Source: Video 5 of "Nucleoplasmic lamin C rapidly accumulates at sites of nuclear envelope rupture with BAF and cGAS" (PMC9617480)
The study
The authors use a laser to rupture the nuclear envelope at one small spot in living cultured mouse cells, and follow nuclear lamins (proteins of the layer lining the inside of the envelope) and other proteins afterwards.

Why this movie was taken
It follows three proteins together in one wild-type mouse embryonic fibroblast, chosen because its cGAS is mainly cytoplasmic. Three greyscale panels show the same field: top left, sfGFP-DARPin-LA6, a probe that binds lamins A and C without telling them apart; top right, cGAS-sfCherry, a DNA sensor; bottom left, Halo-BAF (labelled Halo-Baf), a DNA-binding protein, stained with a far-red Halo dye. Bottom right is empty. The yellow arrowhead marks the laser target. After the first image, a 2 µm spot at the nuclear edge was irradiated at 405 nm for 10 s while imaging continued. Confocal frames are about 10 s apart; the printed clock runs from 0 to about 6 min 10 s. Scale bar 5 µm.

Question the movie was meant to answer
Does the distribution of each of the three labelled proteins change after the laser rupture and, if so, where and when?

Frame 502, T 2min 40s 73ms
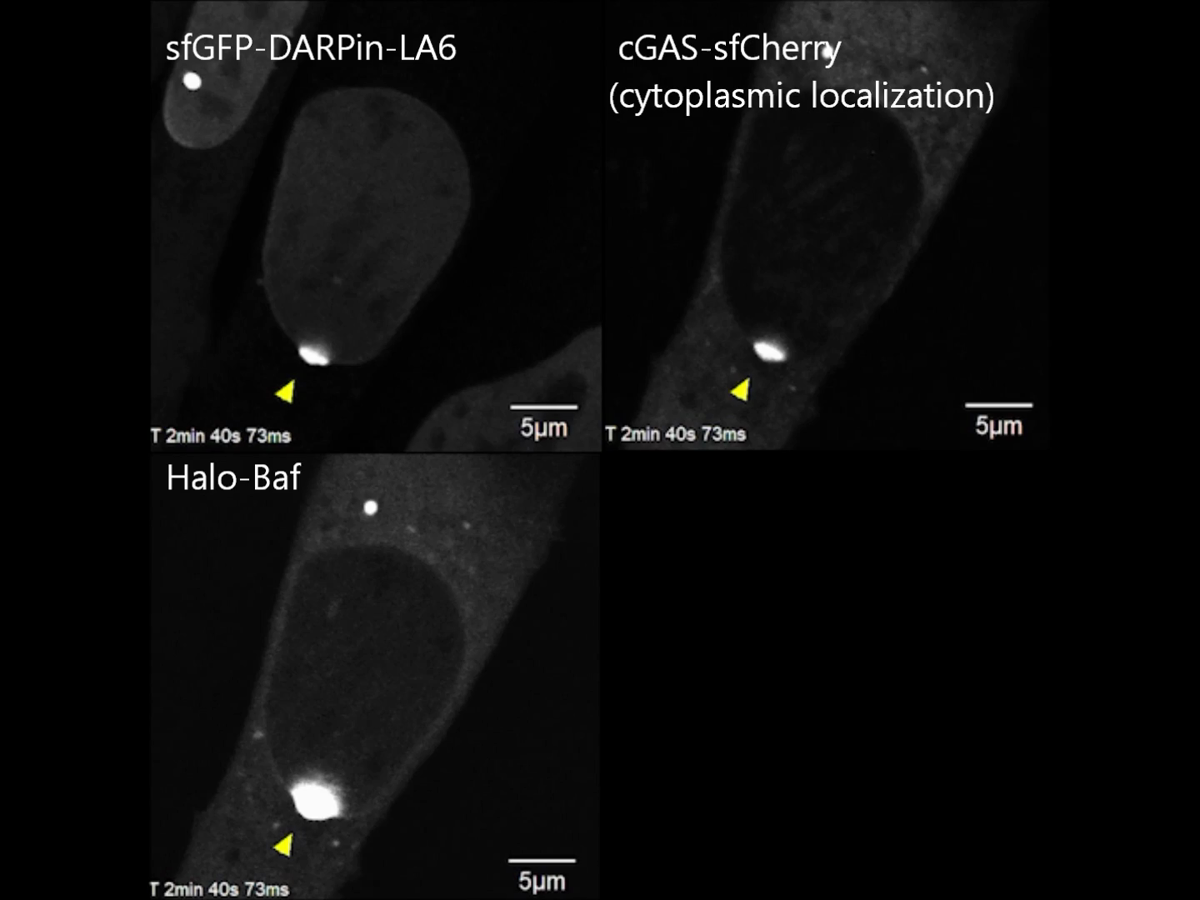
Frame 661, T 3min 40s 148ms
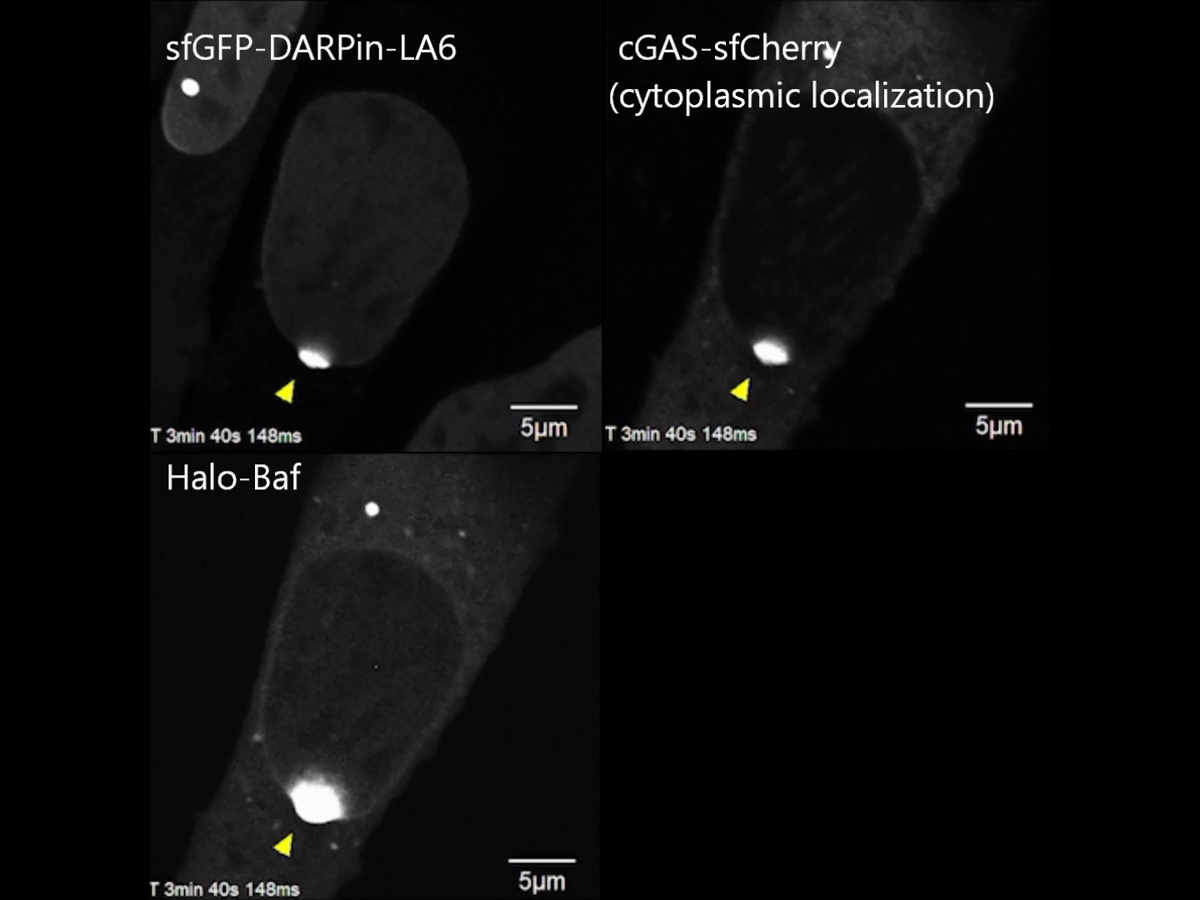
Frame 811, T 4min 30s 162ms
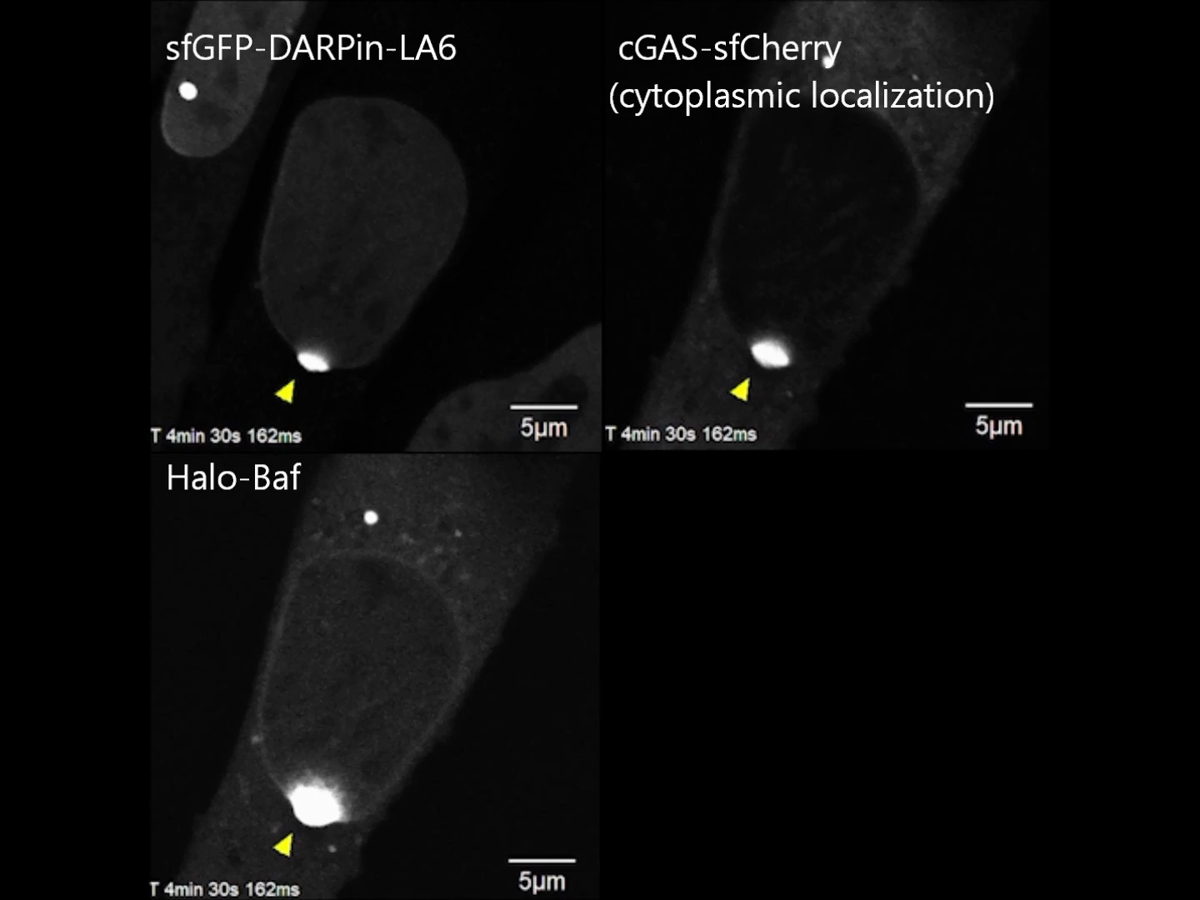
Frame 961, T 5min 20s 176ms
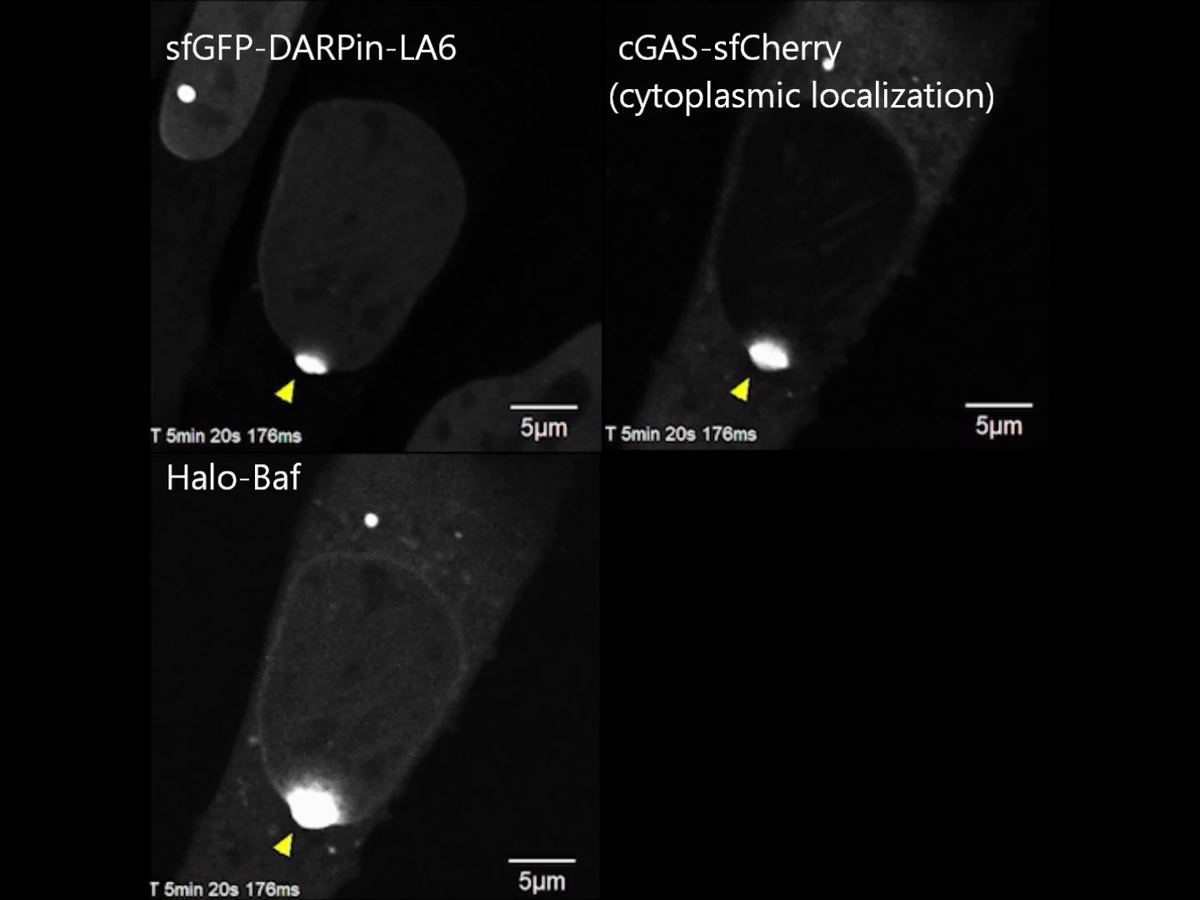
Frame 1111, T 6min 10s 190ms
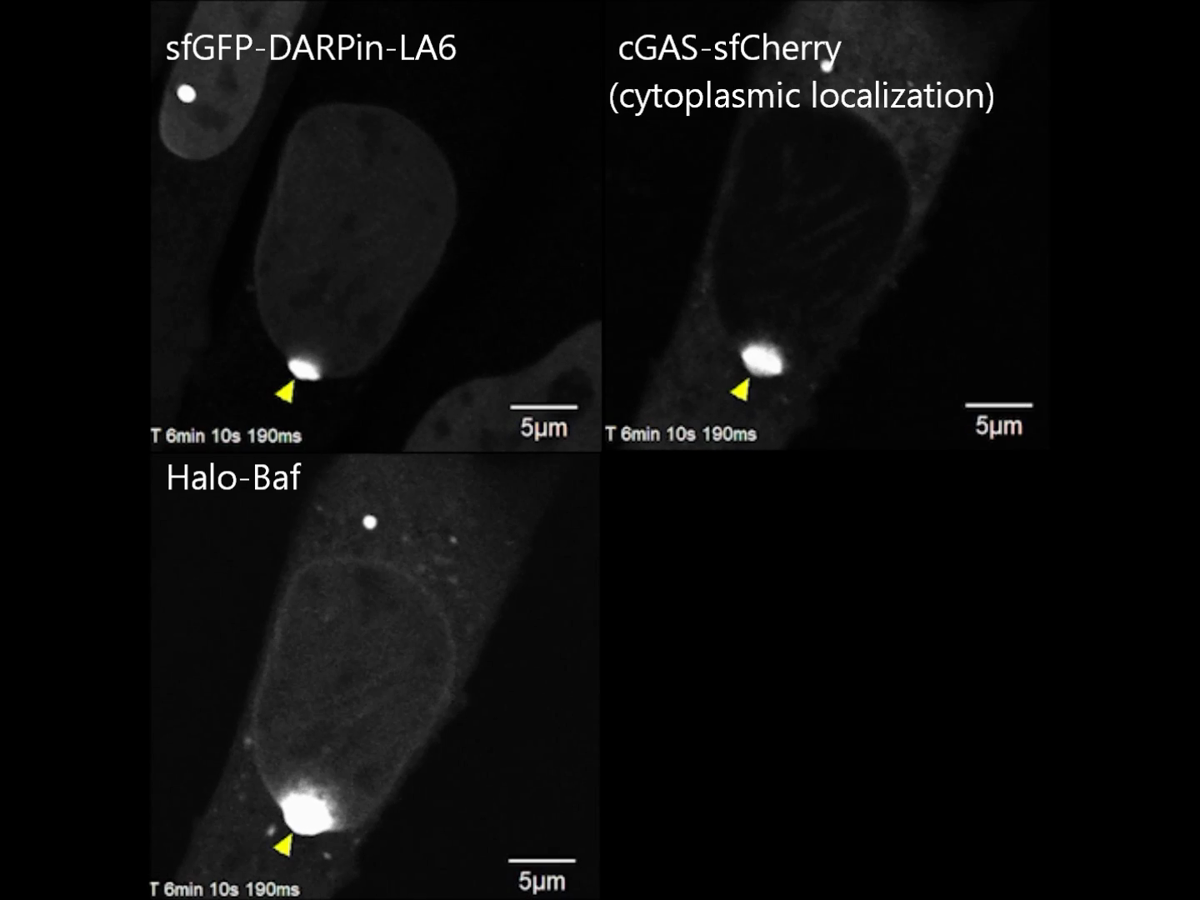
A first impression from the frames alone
BAF moves in two stages, a bounded haze at the break and then a slow rise across the nucleus that cGAS does not share. The haze lies on the nuclear side of the plaque with a ragged inner edge. Nucleoplasmic BAF stays flat for about two minutes, then rises near the break and later at the far pole, ending at or above the dimmed cytoplasmic level. A small protein entering an open hole should cross a nucleus in seconds, so the delay suggests BAF is first captured by chromatin sites near the hole and escapes when these fill or when it is released. cGAS, also captured, never spreads. Release from DNA and breakthrough of continued entry remain indistinguishable. A similar later course is described in human fibroblasts, as the notes record.

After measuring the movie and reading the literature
Repair protein BAF pauses, then fills one nucleus
In one of the two filmed cells that carry labelled BAF, the protein piled up at a laser-made hole in the nuclear envelope for about two minutes and only then spread outward from the hole through the whole nucleus, a sequence already described in human fibroblasts.

When the nuclear envelope is torn, BAF from the cytoplasm binds the exposed DNA. The question was whether BAF then also fills the nucleus, and why so late. First the limits: the nucleus-wide rise is in one of two filmed cells, and nothing here tests its cause directly (no tracer, no DNA-binding mutant, no inert reporter in the same cell).

The observation holds for Video 5. Nuclear BAF away from the break is level from about 50 to 100 s, then climbs about 1.8-fold by 370 s, ending above the depleted cytoplasm. The rise is ordered: fitted onset is 110 s at 5-6 um from the plaque and 155 s at 14-16 um, and threshold crossing gives the same order with later absolute times. The haze by the plaque is a steep, still-growing gradient, not a bounded compartment. cGAS falls everywhere beyond 5 um, but it too extends late to about 3 um. Glare and file repeats do not explain the rise; some overlying signal cannot be fully excluded.

Why the delay? The laser also bleached BAF in this nucleus, leaving a gradient that nearly evened out within 20-30 s. BAF therefore crosses the nucleus in about half a minute, and a hold of about 100 s at 5 um must arise at the break. In other cells nuclear reporters begin to leave within the first minute, so the hole is probably open then, though NLS-Halo exchange is only partial at 2 min. Mean BAF at the site levels off at about 90-180 s in the paper's own plot, about when the rise starts here. Capture by DNA near the hole is the natural explanation (inferred, about 80% for this cell). Whether BAF escapes because sites fill or because it is released cannot be decided.

Against generality, Video 6, a cell with nuclear cGAS and a smaller plaque, shows only a creep of 2-3 grey levels with no order from the break. Stills of other cells show only the haze.

In what I read, the source paper measures BAF at the rupture site and not in the rest of the nucleus. The biology is in print elsewhere: Sears and Roux described cytosolic GFP-BAF gathering at the break before slowly dissociating onto the envelope and into the nucleoplasm of human fibroblasts. What this movie adds is timing in one mouse cell: an ordered onset, and evidence that the wait is local. It is a footnote, not a new phenomenon.

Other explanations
1. Slow diffusion alone from an open hole. FOR: a 45-50 s lag over 10 um implies roughly 1 um2/s (estimate, L^2/2t). AGAINST: bleach gradient gone in 20-30 s while BAF at 5-6 um is flat to at least 110 s. About 6%.
2. Uniform entry through pores or failed export. FOR: equal slopes beyond 5 um; the small unordered creep in Video 6 would fit it. AGAINST: ordered onset by two methods in Video 5. About 7%.
3. Glare, focus change or overlying cytoplasm. FOR: plaque saturated, the nucleus moves and shrinks, BAF-cGAS texture correlation stays positive. AGAINST: outside pixels fall; BAF-lamin correlation rises; cGAS and lamin fall in the same pixels. About 4%.
4. Recovery of bleached BAF. FOR: about 25% of nuclear BAF was lost at the laser step, and Video 6 creeps up without overshoot. AGAINST: Video 5 overshoots the pre-laser level (27 versus about 21). About 3%.
Within the preferred explanation, breakthrough on filled sites and timed release stay unseparated.

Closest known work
PMC8909658 (Sears & Roux 2022, opened) is nearest. SAME: nucleus bleached before laser rupture; cytosolic GFP-BAF gathers at the rupture 'before slowly dissociating from the DNA at the rupture site and onto the NE and into the nucleoplasm'; the A12T mutant reaches the far nucleoplasm faster. DIFFERENT: human BJ-5ta cells, quantified at 3 min; in the passages read no onset-versus-distance curve and no cGAS comparison. LEFT AS NEW: only the timing in one mouse cell (ordered onset; transit shown not to be limiting in the same nucleus).
It cites ref 67, which I take to be Halfmann 2019; the id I tried was not in the collection, so that paper was not checked.
PMC9458464 (passages) and PMC11445188 (passages): BAF recruitment to ruptures; no nucleoplasmic course in the passages.
PMC8053085 (abstract only): VRK1 phosphorylation alters BAF dynamics and DNA binding.

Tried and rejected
Glare from the saturated plaque: rejected by outside and cell-free pixels. Overlying cytoplasm as the main cause: disfavoured by BAF-lamin texture, not fully excluded. Uniform rise: integer medians looked almost synchronous beyond 5 um, but block means with fitted onset and threshold crossings are ordered. Transit-limited delay: rejected by the bleach gradient. Same order in Video 6: tested and absent. BAF budget: abandoned, plaque saturated and one plane. Rim recruitment: the rim stands out late (45 versus 34 and 35) but its absolute value falls from 65, so not shown.

